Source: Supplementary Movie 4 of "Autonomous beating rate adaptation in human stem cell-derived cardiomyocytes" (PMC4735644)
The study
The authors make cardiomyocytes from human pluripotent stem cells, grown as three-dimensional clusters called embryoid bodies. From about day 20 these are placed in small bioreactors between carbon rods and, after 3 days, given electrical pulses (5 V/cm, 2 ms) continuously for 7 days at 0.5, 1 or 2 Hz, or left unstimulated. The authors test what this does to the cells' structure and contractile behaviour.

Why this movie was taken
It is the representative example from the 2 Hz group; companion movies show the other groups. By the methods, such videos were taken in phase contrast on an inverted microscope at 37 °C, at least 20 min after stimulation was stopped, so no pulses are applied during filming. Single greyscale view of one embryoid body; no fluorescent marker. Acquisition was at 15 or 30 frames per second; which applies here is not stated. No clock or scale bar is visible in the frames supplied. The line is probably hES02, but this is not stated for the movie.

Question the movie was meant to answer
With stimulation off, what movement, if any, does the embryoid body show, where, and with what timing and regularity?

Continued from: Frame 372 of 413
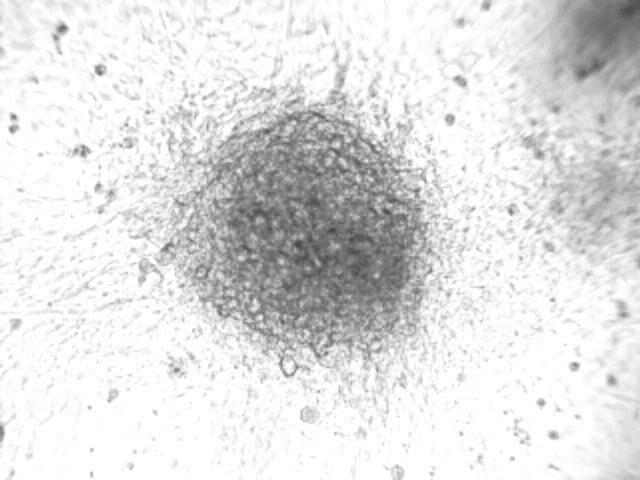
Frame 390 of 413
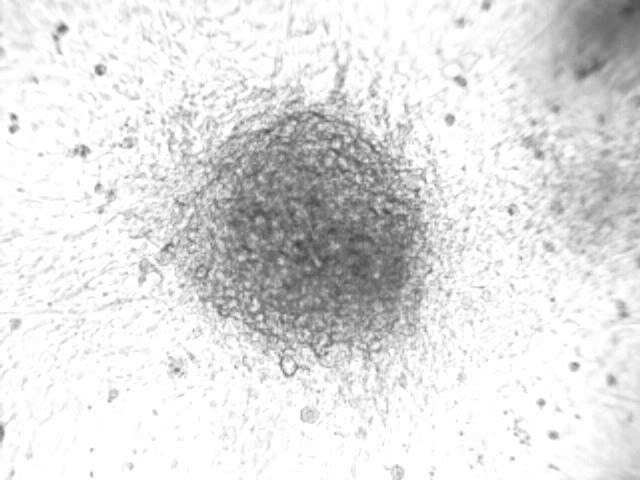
The embryoid body fires its fourteenth beat on schedule, so its unpaced pacemaker is still regular. The mound is at rest at frame 372; by frame 375 the core is patchily dark and the rim's rounded structures are displaced. Shortening is still almost full at 378, is nearly gone by 381, and the tissue rests from about 384 to 390.

The same twitch length bears on the earlier pacing. At 30 frames per second, a visible twitch of 8–11 frames would fit inside the 15-frame cycle of 2 Hz with a short rest. At 15 frames per second it would fill or slightly outlast the 7.5-frame cycle, so the paced tissue either shortened its twitch, as cardiac muscle often does at higher rates, relaxed incompletely, or skipped pulses. The movie cannot say which.

The average interval is still 27.3 frames, and no single one has reached 29. Half or quarter of 2 Hz would need 30 frames at those respective rates, so this rhythm is probably intrinsic rather than an exact fraction of the pacing, though that does not exclude pacing having shifted it. The next beat should begin around frame 401.

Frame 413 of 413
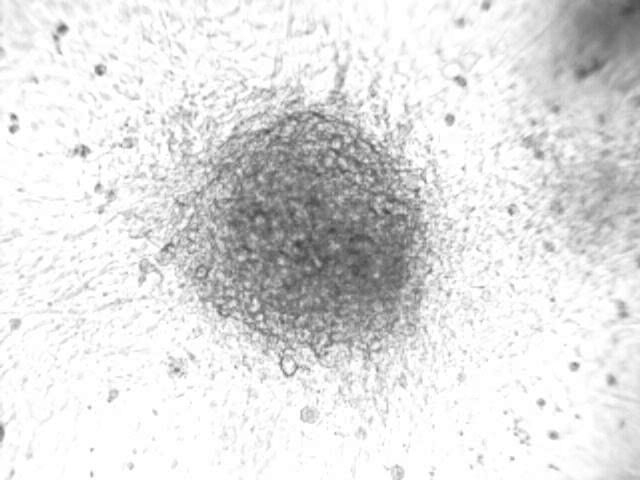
The embryoid body fires its fifteenth and last filmed beat on schedule, so its unpaced pacemaker stays regular to the end. The mound rests through frame 401. By frame 405 the core is patchily dark and the rim's rounded structures are brighter and displaced; by 409 it is nearly relaxed, and by 413 it is back in its resting shape.

The fifteen onsets average 27.3 frames apart, or 1.1 Hz at 30 frames per second and 0.55 Hz at 15, with intervals from about 26.5 to 28.5 frames, a variation of 2%. Unpaced embryoid bodies from human embryonic stem cells elsewhere vary by about 2% too (PMC6773847). The tissue shows no skipped beat, extra beat or lasting shortening.

Together these beats show spontaneous twitching of the mound, which tugs the surrounding outgrowth inward each time, at a rate below the former 2 Hz. Probably one pacemaker region drives electrically coupled cardiomyocytes that clear calcium well before each new impulse. Its location, and whether pacing changed the rate or strengthened the beat, cannot be told without electrical or calcium mapping and the unstimulated group.

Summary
The embryoid body behaves as a self-paced, coupled piece of heart tissue. With pulses off, it twitches fifteen times, starting near frames 20, 47, 74, 101, 128, 155, 182, 210, 238, 265, 292, 320, 347, 374 and 402. Each time the rim draws inward by about 2–3% of the mound's radius, peaks three to four frames after onset, and recoils; by 8–11 frames after onset it is at rest for most of the remaining cycle. Peak rim movement differs by only about 2% between beats, and the tissue returns to the same position each time. The surrounding outgrowth is pulled inward with every beat, less with distance.

Probably one pacemaker region depolarises spontaneously and gap junctions carry the impulse to neighbouring cardiomyocytes, where calcium release engages myosin. Calcium is then cleared and elastic matrix restores length. Phase contrast shows only the motion, so pacemaker, voltage and calcium remain inferred. No extra twitch or lasting shortening appears over the movie, which lasts about 14 s at 30 frames per second or 28 s at 15.

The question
The movie answers this clearly for presence and regularity, and partly for place and absolute rate. The embryoid body beats spontaneously as a whole mound, rim and core together, and the attached outgrowth follows. Beats recur every 27.3 frames on average, with intervals from about 26.5 to 28.5, a variation of 2%. The rate is 1.1 Hz at 30 frames per second or 0.55 Hz at 15, either below 2 Hz if playback is real-time. Unpaced embryoid bodies from human embryonic stem cells elsewhere beat at 0.74–1.85 Hz and also vary by about 2% (PMC6773847), so 1.1 Hz would be ordinary. Frames 291–299 and 346–354 resolve the twitch best; frames 98, 207, 317 and 413 show rest. The initiation site is unresolved: one side moves about a frame before the other, but companion movies show a similar delay in the same direction, so camera read-out probably explains most of it. The companion bodies beat about every 13–14 frames (unstimulated, with some additional smaller movements), every 31 frames (0.5 Hz) and every 48–71 frames (1 Hz). With one body per group and the frame rate unstated, these cannot show what pacing did.

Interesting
Uneven shortening: one side of the rim moves about twice as far as the opposite side, around a nearly stationary patch within the core. The difference is clear; the cause is a guess, probably unequal distribution of cardiomyocytes or anchorage. Fast calcium imaging, then troponin staining of the same body, would separate these.

Moving outgrowth: cells near the mound are drawn inward roughly half as far as the rim, and those at the far margins hardly at all. They are probably non-muscle cells mechanically joined to the mound and dragged by it, since they move inward together with the rim and show no rhythm of their own. The motion is clear; the passive cause is likely but unproven. Traction-force imaging and staining for vimentin and cardiac troponin would test it.

Twitch length against pacing: at 15 frames per second, this twitch would fill or slightly outlast a 2 Hz cycle, so the paced tissue must have shortened its twitch, relaxed incompletely or missed pulses. At 30 it would fit. Low confidence until the frame rate is known. Filming during 0.5, 1 and 2 Hz pacing, with calcium recording, would show capture and relaxation directly.

